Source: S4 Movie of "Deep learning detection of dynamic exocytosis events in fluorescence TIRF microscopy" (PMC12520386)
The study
The authors adapt a neural network to find exocytosis events (fusion of an intracellular vesicle with the plasma membrane) in time-lapse TIRF microscopy, which images the part of the cell close to the coverslip. They compare it with manual annotation and with existing detection methods, in untreated and drug-treated cells.

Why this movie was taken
It is an example from the histamine test. A human retinal pigment epithelial cell (RPE-1) is transfected with VAMP7-pHluorin (green), a lysosomal exocytosis reporter. pHluorin is pH-sensitive: it is quenched in the acidic vesicle lumen and emits light at neutral pH, as when a vesicle fuses with the plasma membrane. The same cell is shown in two panels: left, before histamine; right, after histamine (100 µM, imaged immediately after addition). Each panel has its own clock (minute:second), running from 00:00 to 01:00. The panels are separate recordings played side by side. Scale bars 10 µm.

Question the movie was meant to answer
Do the exocytosis events, or the look of the cell, differ before and after histamine, and if so how?

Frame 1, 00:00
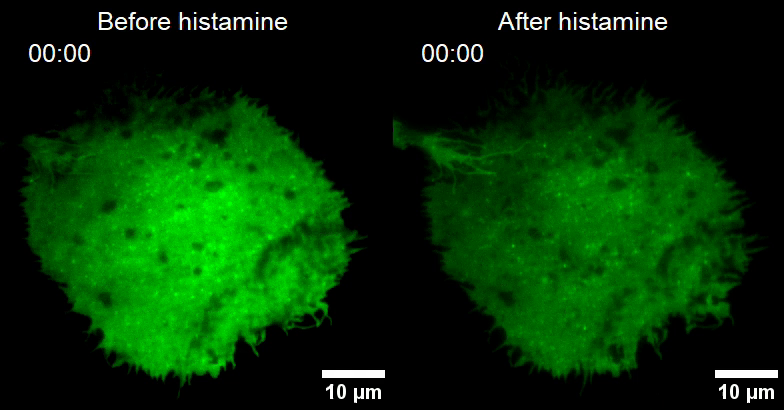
This RPE-1 cell is displaying VAMP7 on its adherent surface. VAMP7 is a vesicle SNARE of late endosomes and lysosomes; from other work, it pairs with plasma-membrane syntaxins and SNAP23 to drive fusion. The pHluorin faces the acidic lumen, so a fusion pore neutralises the lumen and should make a vesicle flash, then fade as VAMP7 spreads into the membrane. In human RPE cells, 100 µM histamine raises cytosolic calcium through Gq-coupled H1 receptors [PMC5867311], and calcium can trigger lysosomal exocytosis [PMC439782]. In HeLa cells, however, histamine-driven fusion of multivesicular bodies survived calcium chelation and needed PKC acting on SNAP23 [PMC5839777]. The experiment asks whether histamine drives fusion here.

In both recordings the cell is well spread and fringed with fine spikes, probably filopodia or retraction fibres. The diffuse glow is mostly VAMP7 already at the surface, and the dark patches are probably places where the membrane lifts off the glass. Small puncta dot both, but one frame cannot separate fusing vesicles from clustered or endocytic VAMP7. After histamine the outline and many dark patches persist, so adhesion is largely preserved. The glow is about 40% dimmer, to a similar degree in centre and margin, so a cell-wide cause such as bleaching or illumination is likelier than local VAMP7 loss. A branched process at one edge, possibly a neighbour's, is more prominent.

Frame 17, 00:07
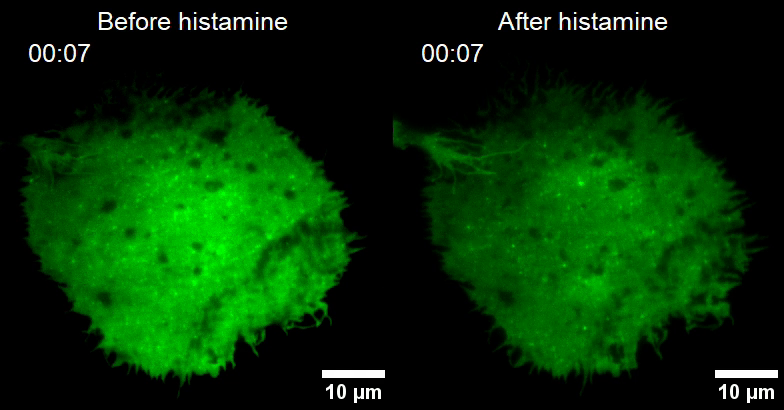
The cell is now fusing VAMP7 vesicles with its adherent membrane in the histamine recording. By about 1 s, several sites in its central region and toward one side have lit up abruptly, as expected when fusion pores neutralise acidic lumens, and most fade within a second or two. The largest, beside a cluster of dark patches, lights at 1.4 s and is an irregular patch about 2.4 µm wide by 2 s. It stays near full brightness to about 4 s, though its core exceeds the display range, then drops by more than half by 7 s while widening to about 5 µm. That spreading fits VAMP7 diffusing away in the plasma membrane, and argues against a vesicle simply drifting into the TIRF field. Its size and persistence suggest a large lysosome or several fusions at one place. More sites flash at about 4 s, and at 6.6-7 s one toward the dark fold and another near the large oval dark patch.

About 14 clear flashes occur in these 7 s, against one small brightening beside the dark fold before histamine, judged by the same brightness rise. The burst fits Gq signalling from H1 receptors, through calcium, PKC or both; neither is measured. The outline holds, so fusion changes without obvious retraction.

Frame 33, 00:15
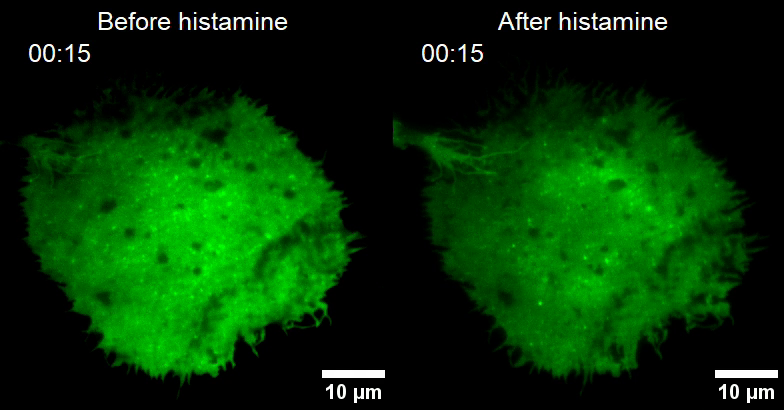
Histamine-treated, the cell now fuses VAMP7 vesicles even faster, so the first flashes were the start of a sustained response rather than a single burst: about 33 clear flashes in these 7-8 s, roughly twice the previous interval. At about 8-9 s, sites light up across its central region and toward one side, including a patch about 2-3 µm wide some 6 µm from the 7 s punctum, one beside the oval dark patch, and another close to the earlier large event. By 11-12 s many have softened into haze. At 12-13 s more sites flare beside the large oval dark patch and farther out, then dim by 15 s as other puncta appear.

This recurrence suggests preferred fusion zones, probably where lysosomes are concentrated. The local glow left around them fits VAMP7 being delivered faster than it disperses or is retrieved; membrane moving closer to the glass could contribute, but would not readily explain the brief flashes. The climb over several seconds could reflect building second-messenger signalling or vesicles still being primed, but that is a guess. Before histamine, the cell shows only one clear flash, near 10 s, which fades within about a second or two.

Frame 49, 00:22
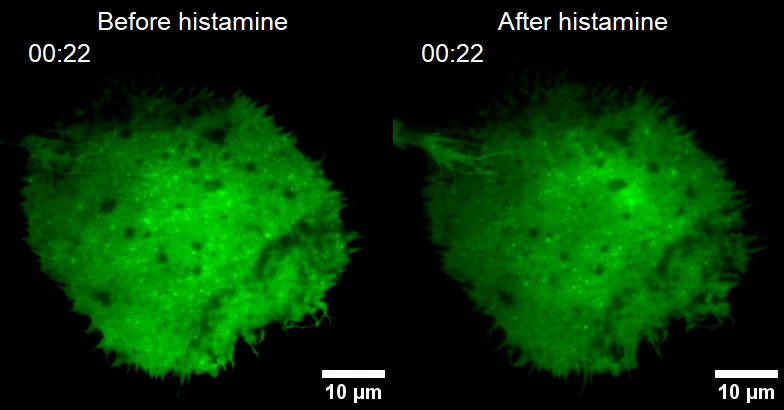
Under histamine the cell is still fusing VAMP7 vesicles briskly, with about 22 clear flashes in this interval, but the balance between its fusion zones has shifted. Around the lower central dark patches, sites flare at 15-17 s and one lights again at 20 s; by 22 s no distinct flash remains there. The area's average glow nevertheless holds at its raised level, so the delivered VAMP7 has spread out locally rather than been cleared.

Beside the large oval dark patch, on the side facing the dark fold, the signal builds in steps from about 16 to 21 s into a zone roughly 4 µm across that persists at 22 s. A patch this wide could linger for seconds by diffusion alone, but its rise needs repeated delivery, or membrane settling closer to the glass. Isolated sites still flash briefly: one near the centre at 18 s, and a patch of about 2 µm plus a punctum nearer the edge at 21 s, mostly faded about a second later, as expected for fusion.

Before histamine, one site lights abruptly at 20 s and stays bright as a compact spot to 22 s. It may be a fusion whose VAMP7 stays in place, or an unquenched vesicle arriving, so the untreated cell is quiet but not inactive. The outline holds in both recordings.

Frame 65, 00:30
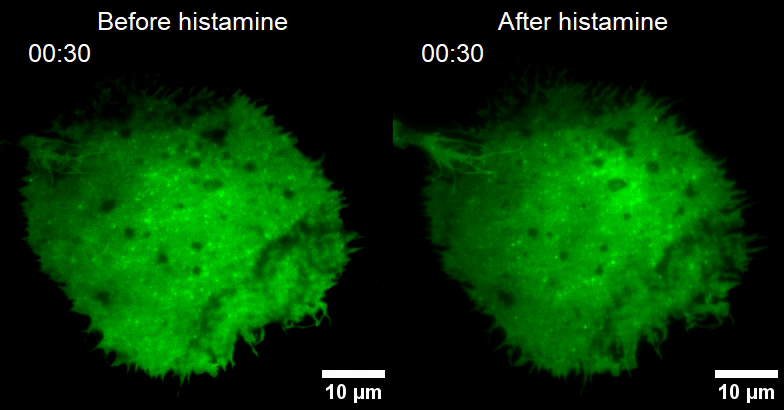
The histamine-treated cell keeps fusing VAMP7 vesicles at about the same rate, with some 26 clear flashes, now mostly small and scattered and none as large as the earliest patch. At 23 s several puncta light in the lower centre and near the oval dark patch, together with a patch between that patch and the dark fold. At 24 s a site about 1 µm wide flares beside a small dark patch and is gone by 26 s, as a brief fusion should be. Others appear along the dark fold near one side at 26-27 s and beyond it at 28 s, so release is not confined to the earlier zones. The largest ready vesicles may have been used up, but the steady count argues that supply and drive are holding; neither is measured.

Around the oval patch, the zone keeps most of its brightness while its surroundings rise, so its peak stands out less and the bright area widens from about 4 to 7 µm by 30 s. This fits VAMP7 spreading through the plasma membrane while smaller fusions nearby add more, though closer membrane contact could contribute.

Before histamine, the cell also makes a few small flashes, at 25, 27 and 29 s, which shows a low basal rate of VAMP7 fusion. Both outlines hold.

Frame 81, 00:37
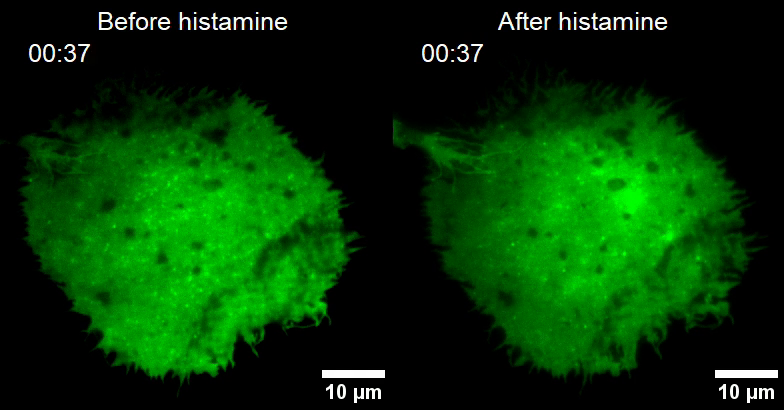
The histamine-treated cell has added VAMP7 again to its strongest fusion zone. After small flashes around it at 31-33 s, the zone beside the oval dark patch brightens from about 33 s into an intense area roughly 6 µm wide on the side facing the dark fold, and stays bright through 37 s; its core now exceeds the display range, so its true peak is hidden. Diffusion alone would spread and dim VAMP7, so this rise probably means new vesicles are fusing there faster than it disperses; membrane settling closer to the glass remains possible, since the whole central surface brightens at the same time.

Fusion also recurs elsewhere, at about 20 clear flashes in this interval. Strong flashes come near 30 s in the lower centre and beside a dark patch away from the fold, with more in the lower centre at 32 s and 36 s; one nearer the middle lights at 34 s and softens by 37 s. Beside the dark fold, a site lights at 31-32 s, steps up again at 33 and 36 s and is still bright at 37 s, longer than a single small fusion usually lasts, so repeated fusions or slow VAMP7 escape are likely. Before histamine, the cell makes no flash of that strength in this interval.

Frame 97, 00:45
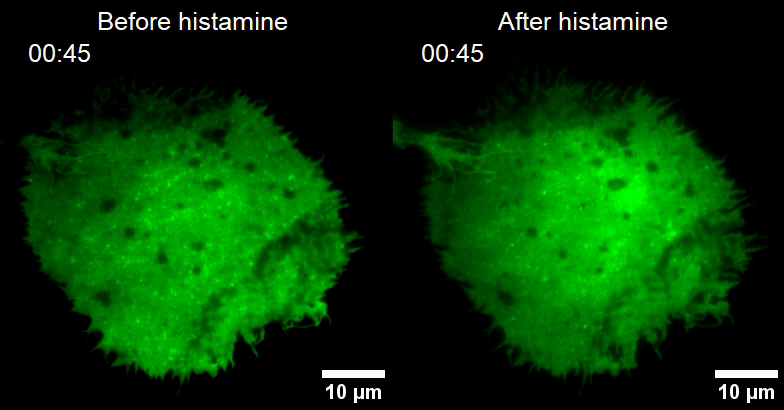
The histamine-treated cell is still delivering VAMP7, about 22 clear flashes in this interval, and its central surface pool keeps growing. The zone beside the oval dark patch stays intense throughout. A fresh site extends its outer flank at 41 s and fades by 43 s; beyond that no decay can be read, because about half of the zone is brighter than the display can show. Continued small fusions, slow dispersal or close membrane contact could each hold it up. Above the oval patch, a smaller site lights at about 41 s and fades over the next two to three seconds.

Fusion also continues elsewhere: at 41 s several sites flare in the lower centre, then largely disperse by 42 s. The site beside the dark fold dims from 39 to 44 s and lights again at 45 s, which favours repeated fusion there over slow VAMP7 escape.

The central glow is brighter and wider than at 37 s, with its clearest step at the time of the 41 s flashes, while the margin farthest from the zones changes little. Delivery therefore probably still outpaces retrieval, although closer membrane contact could contribute. Before histamine, the cell shows only two small flashes, near 41-42 s, and its surface pool has dimmed by about 10% since the start, perhaps by bleaching. Both outlines hold.

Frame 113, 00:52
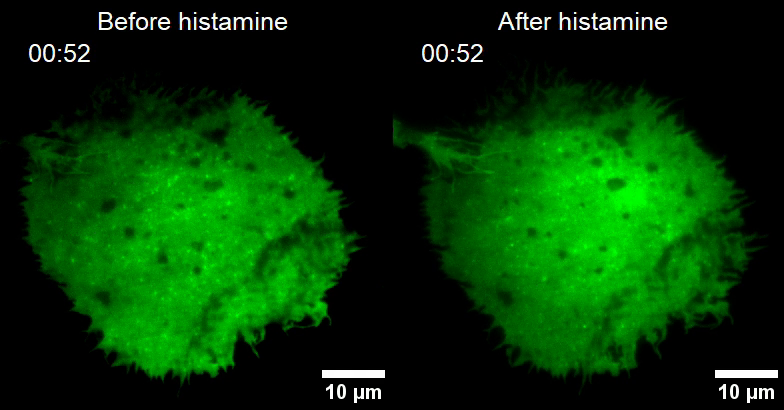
The histamine-treated cell is still fusing VAMP7 vesicles, but with fewer visible flashes, about 9 in this interval against 22 in the one before, and its central surface pool has stopped growing. Delivery is now roughly balanced by dispersal, retrieval and bleaching. The clearest isolated event lies among the dark patches below the centre: a site about 1-2 µm wide flares at 47 s, softens by 48 s and is mostly haze after 50 s, as expected when VAMP7 escapes into the plasma membrane. Beside the dark fold, the site bright at 45 s fades by 48-50 s, relights at 51 s and dims again by 52 s, strengthening the case for repeated fusion there.

The zone beside the oval dark patch stays bright throughout, with most of it beyond the display range, so its trend cannot be judged. Small fusions may still feed it unseen, or slow dispersal or close membrane contact could hold it up. The same glow may conceal weak events elsewhere, so part of the drop in flashes could be lost contrast.

Before histamine, the cell makes a textbook small fusion near the oval patch at 46 s, a flash that turns to haze within a second, and another flash at 50 s. This is the same process at a lower rate. Both outlines hold.

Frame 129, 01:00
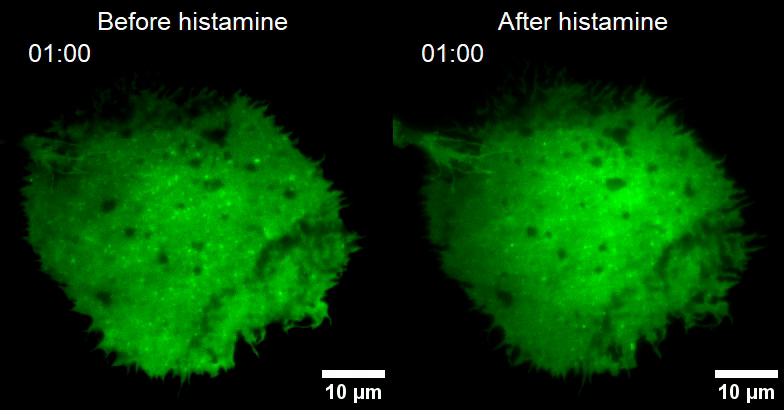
By the end of the minute, the histamine-treated cell is still fusing VAMP7 vesicles, at about 9 clear flashes in this interval, but its strongest zone is easing. Beside the oval dark patch, the glow slips back partly within display range by 60 s and merges further into the central surface pool, as expected if VAMP7 diffusion and perhaps retrieval now exceed delivery there. The site beside the dark fold flares again at 53 s and fades over about three seconds, further supporting repeated fusion. Lower-centre sites light at 55-56 s and another beside small dark patches at 57 s, then disperse. Near the lower margin, a bright punctum appears within one frame at 56 s and loses about 40% of its gain by 60 s without an obvious halo; it could be a fused vesicle releasing VAMP7 slowly, or a newly arrived unquenched structure.

Before histamine, two clear flashes at 56 and 57 s dim and spread, so the untreated cell fuses too. Across the minute, histamine coincides with roughly ten times more clear flashes, about 155 against 13, and a central VAMP7 pool over 60% brighter than at its start, while the cell's footprint barely changes. Calcium and PKC signalling are the likely triggers, but neither is shown here.

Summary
VAMP7 is a vesicle SNARE of late endosomes and lysosomes. When a vesicle fuses, its acidic lumen neutralises, VAMP7-pHluorin lights up, and VAMP7 then spreads into the plasma membrane. Before histamine, this RPE-1 cell fuses VAMP7 vesicles at a low rate, about 13 clear flashes in the minute, over a surface pool that dims by about 10%, probably by bleaching. After histamine, about 155 flashes pass the same brightness cut-off. Several come by 1 s, and the largest is about 2.4 µm wide at 2 s and a fading patch 5 µm wide by 7 s. The rate peaks at 8-15 s, stays high to 45 s, then falls by more than half, although the brighter background may hide some later flashes. From 16 s a strong zone builds beside the oval dark patch, widens to about 7 µm by 30 s, and brightens again from 33 s beyond the display range. The central VAMP7 pool rises by more than 60% and levels off from about 45 s, probably because delivery first outpaces and then matches dispersal and retrieval. The cell's footprint barely changes. H1-receptor signalling is the likely trigger. Histamine raises calcium in human RPE cells [PMC5867311], but in HeLa cells its effect on multivesicular-body fusion survived calcium chelation and needed PKC and SNAP23 [PMC5839777]. None of these was measured here.

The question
Yes, for this cell: histamine is followed by roughly ten times more fusion-like flashes, many of them larger, concentrated in the central region, and by a brighter central surface pool. The flashes at 1-2, 8-13, 21, 24, 30 and 47 s show this best, and comparing 00:00 with 00:45 shows the accumulation. The difference is one of rate and scale rather than on versus off, because the untreated cell also flashes, for example at 46 s and 56-57 s. Cell shape and most dark patches persist, so there is no obvious retraction. The movie shows that activity differs, but not why: it is one cell with no vehicle control, and the brighter surface pool before histamine could hide small events. Closer membrane contact may also add to the central glow.

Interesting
1. Fusion concentrates centrally: a region covering under a third of the cell's footprint holds about 70% of the flashes. The lower centre flashes again and again from 1 to 55 s. The zone beside the oval dark patch flashes most clearly at 8-17 s, with smaller flashes around it later; its later brightening is less securely fusion. Lysosomes or fusion machinery may be concentrated there. I am fairly sure of the recurrence, less of the cause. Imaging lysosomes, microtubules and syntaxin or SNAP23 in the same cell would test this.

2. The site beside the dark fold brightens in steps at 31-36 s, dims by 44 s, and relights at 45, 51 and 53 s. It may take successive vesicles, or one vesicle's pore may reopen and close; in mouse fibroblasts, many fused lysosomes release only part of their contents and can hold membrane protein in puncta [PMC439782]. I moderately favour successive vesicles. Faster imaging with a lumenal cargo would separate these, as would brief external acid, which quenches pHluorin only while it is open to the outside.

3. The central pool grows by more than 60% while the margin gains only about 20%, so VAMP7 is probably delivered locally faster than it spreads or is retrieved. Confidence is moderate, because membrane closeness could contribute. A second membrane dye would control for contact, photobleaching recovery would measure diffusion, and blocking dynamin would test retrieval.

